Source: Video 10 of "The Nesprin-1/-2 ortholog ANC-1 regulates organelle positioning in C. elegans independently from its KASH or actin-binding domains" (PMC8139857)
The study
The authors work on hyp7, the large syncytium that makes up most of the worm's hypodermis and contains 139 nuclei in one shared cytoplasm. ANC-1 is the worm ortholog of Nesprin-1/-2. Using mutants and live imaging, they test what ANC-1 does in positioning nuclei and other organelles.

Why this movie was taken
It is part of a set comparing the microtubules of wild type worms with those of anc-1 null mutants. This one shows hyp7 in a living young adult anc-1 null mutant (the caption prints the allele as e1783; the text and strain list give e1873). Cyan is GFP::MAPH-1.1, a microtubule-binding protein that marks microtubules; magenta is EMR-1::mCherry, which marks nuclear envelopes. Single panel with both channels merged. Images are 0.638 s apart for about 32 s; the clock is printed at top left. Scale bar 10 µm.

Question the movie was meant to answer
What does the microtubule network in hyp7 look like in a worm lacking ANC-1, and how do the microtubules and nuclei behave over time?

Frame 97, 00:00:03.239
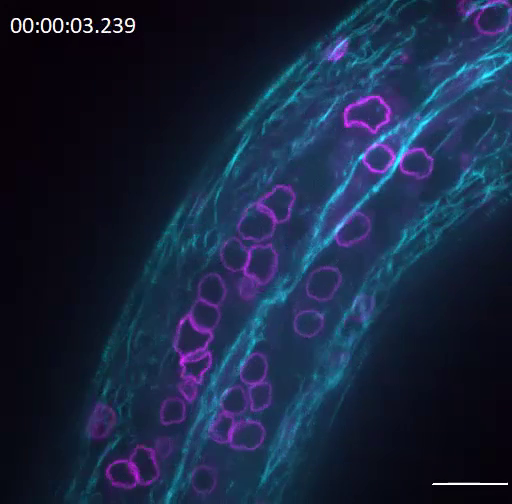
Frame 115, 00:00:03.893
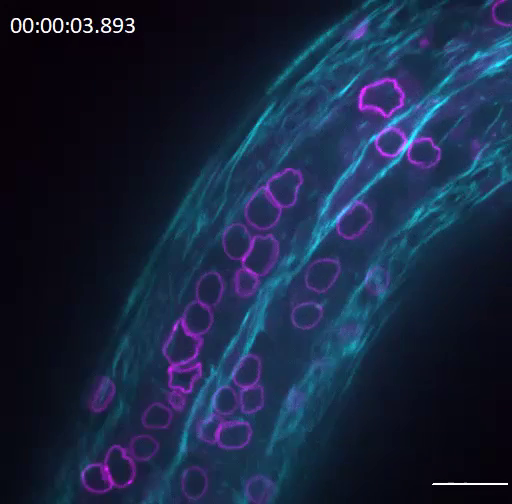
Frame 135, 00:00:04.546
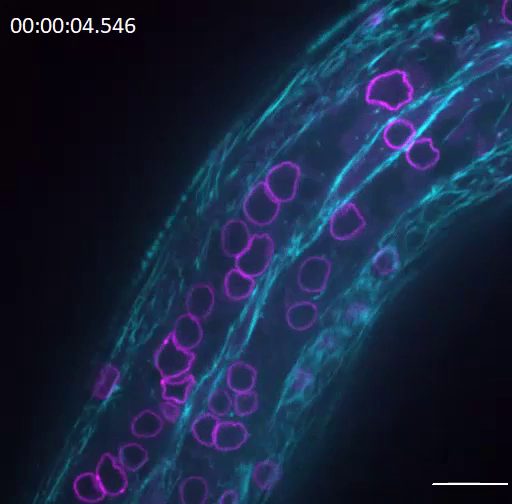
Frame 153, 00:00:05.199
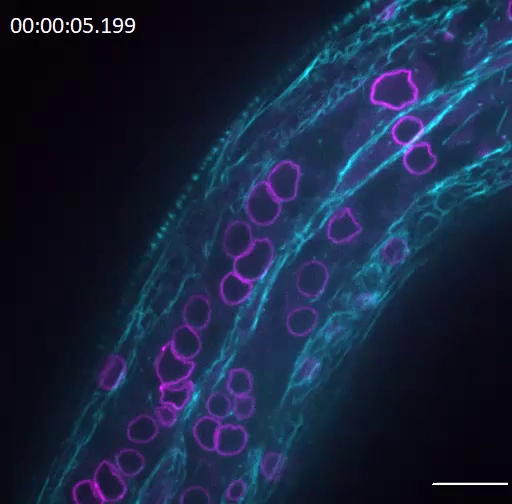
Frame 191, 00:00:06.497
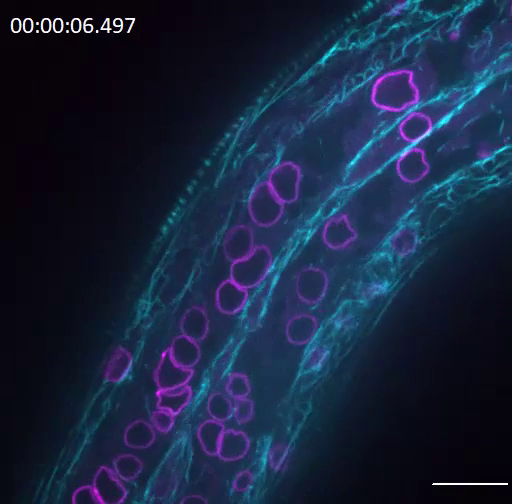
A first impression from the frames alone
Nuclei that do not touch each other gain notches on the same body-axis side during the slip, and the pattern changes when the slip reverses. Seen: between about 3.2 and 6.5 s all three nuclei gain or deepen a notch facing the direction in which the tissue advances. The large nucleus meanwhile loses its original concavity on the opposite side. The notches persist through the quiet phase. During the reversal (about 27-32 s) the large nucleus re-indents on its original side, the angular nucleus's notch partly fills, and the former neighbour's notch moves. Inference: the shared orientation argues against each dent being a private imprint from a neighbour. One possibility is a flow-made shape with a concave rear, as known for red cells in narrow capillaries. The envelope would then record the direction of slip relative to the tissue. Against this, the large nucleus slips little, and its first notch starts while it is advancing.

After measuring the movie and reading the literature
Some sliding nuclei dent on their trailing side
In one bending worm without the anchor protein ANC-1, 6 of 15 measurable loose nuclei clearly shifted their dents toward the end that trails as they slid, none clearly shifted the other way, and 2 of 16 partly switched back when the motion partly reversed.

Three tests that a causal claim needs are missing or failed. A z-stack to exclude rolling does not exist. Cytoplasm flow beside the nuclei could not be measured reliably. No other opened movie shows a labelled slip, and a notch in Video 2 faces sideways. Everything below is one slip in one worm.

In that slip the body wall moves along its length between about 3 and 8 s and the loose nuclei stay behind. Edge patches advance about 16 µm, an edge nucleus 11 µm, so the amplitude is approximate. The large nucleus lags too, contrary to the first reader.

The reported notches are real. Before the slip the large nucleus, the former neighbour and the angular nucleus are dented on one side (0.42, 0.12, 0.13 µm). Afterwards that side is smooth and each has a notch of about 0.32 µm on the trailing side. The notches last more than 10 s in still images, so blur is not the cause.

How general is it? Six of 15 nuclei shift by at least 0.11 µm toward the trailing side and none the other way. Beyond the three chosen nuclei that is 3 of 12, all partly touching neighbours. Three nearly free nuclei stay round, two of them slipping as far as the angular one. Every one of the 15 signs agrees, and counts fall to 0 of 15 with the axis inverted, but most shifts are as small as noise, and a quiet sham comparison also gave 12 of 16 signs one way. Against that, 0 of 16 sham shifts reach 0.11 µm.

The reversal is thin: only the large and angular nuclei clearly change back, 2 of 16. The former neighbour's notch moves without flipping.

Seen, then, is a trailing-side bias in a subset. Untested is why. Pressure from cytoplasm and packed organelles, with slow recovery, fits best and is close to the authors' own suggestion. A fluid-made, red-cell-like shape fits poorly, because dents outlast the flow and nuclei with equal slip differ. Rolling or focal shift remains open since some sections enlarge, and the large nucleus may face a private obstacle.

The paper reports dents and bulk flow; Figs 4, 10 and 11 and the text passages read do not give dent direction or its reversal. The nearest work outside it, on oomycete nuclei, concerns stretching. What remains new is a directional bias, worth a z-stack experiment with imposed bending.

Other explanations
1. Rolling or focal shift exposing other parts of already dented nuclei (about 25%). For: one plane; A's section grows from 17.6 to 22.8 µm2, and G and J also grow; slip is long enough to roll a nucleus; coherent rolling would give a common direction. Against: A carries + and - notches together at 4.5-5.2 s and again at the end; C and D barely change area; M's envelope pattern keeps its angle after the slip (r=0.88 at 0 degrees) and roughly across it (r=0.54 at 22 degrees). For A, D, E and F the pattern across the fast slip is uninformative, so rolling is not excluded.

2. Imprint of an adjacent body (about 12% as the general cause, higher for A). For: A's new notch faces a brighter diffuse red body (62 versus 48, then 56 versus 43 grey levels); G, J and N touch other nuclei elsewhere. Against: contact arcs are masked; C and D show no excess red or green. Unlabelled organelles are not excluded.

3. Fluid-only concave rear, as in red cells (about 10%). For: axis-aligned, begins during slip. Against: C and D deepen after the fast slip and keep the dent more than 10 s; E and F stay round; relative flow unknown.

4. Motion blur, compression or repeats (under 3%). Outlines at 3.2-4.5 s are jagged, but notches persist in still images.

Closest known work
Nearest: PMC8139857 (source, opened at keyword passages): same worms, dents, bulk flow and suggested pressure; what is left as new is the trailing-side bias in 6 of 15 nuclei and partial switch-back in 2 of 16.
PMC8139855 (its eLife Insight, opened by keyword): spherical wild-type nuclei, misshaped organelles without ANC-1; no direction in the passage returned.
PMC6775453 (Phytophthora nuclei, opened by keyword): hydrodynamic nuclear shapes, but stretching with a microtubule and centrosome role rather than trailing dents.
PMC6470855 (red cells in a narrow channel, opened by keyword): slipper and parachute shapes in simulated steady flow; whole cells.
PMC9376816 (search opening only, a check, not opened): nuclei invaginate locally around slender obstacles, favouring the adjacent-body rival.

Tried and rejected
Neighbour-nucleus imprint as the whole cause: contact arcs masked, bias remains. Arbitrary axis: scanned, best on slip axis. Relying on sign counts: rejected after the sham, since one quiet comparison also gave 12 of 16. Dose effect of slip, size or brightness: not found in 16 nuclei. Fluid flow beside nuclei: attempted, inconclusive. In-plane rotation: helpful for M, uninformative for A, D, E, F. M's brief +0.41 just after the slip: falls to 0.05 in the quiet phase, not counted. Video 2: against.

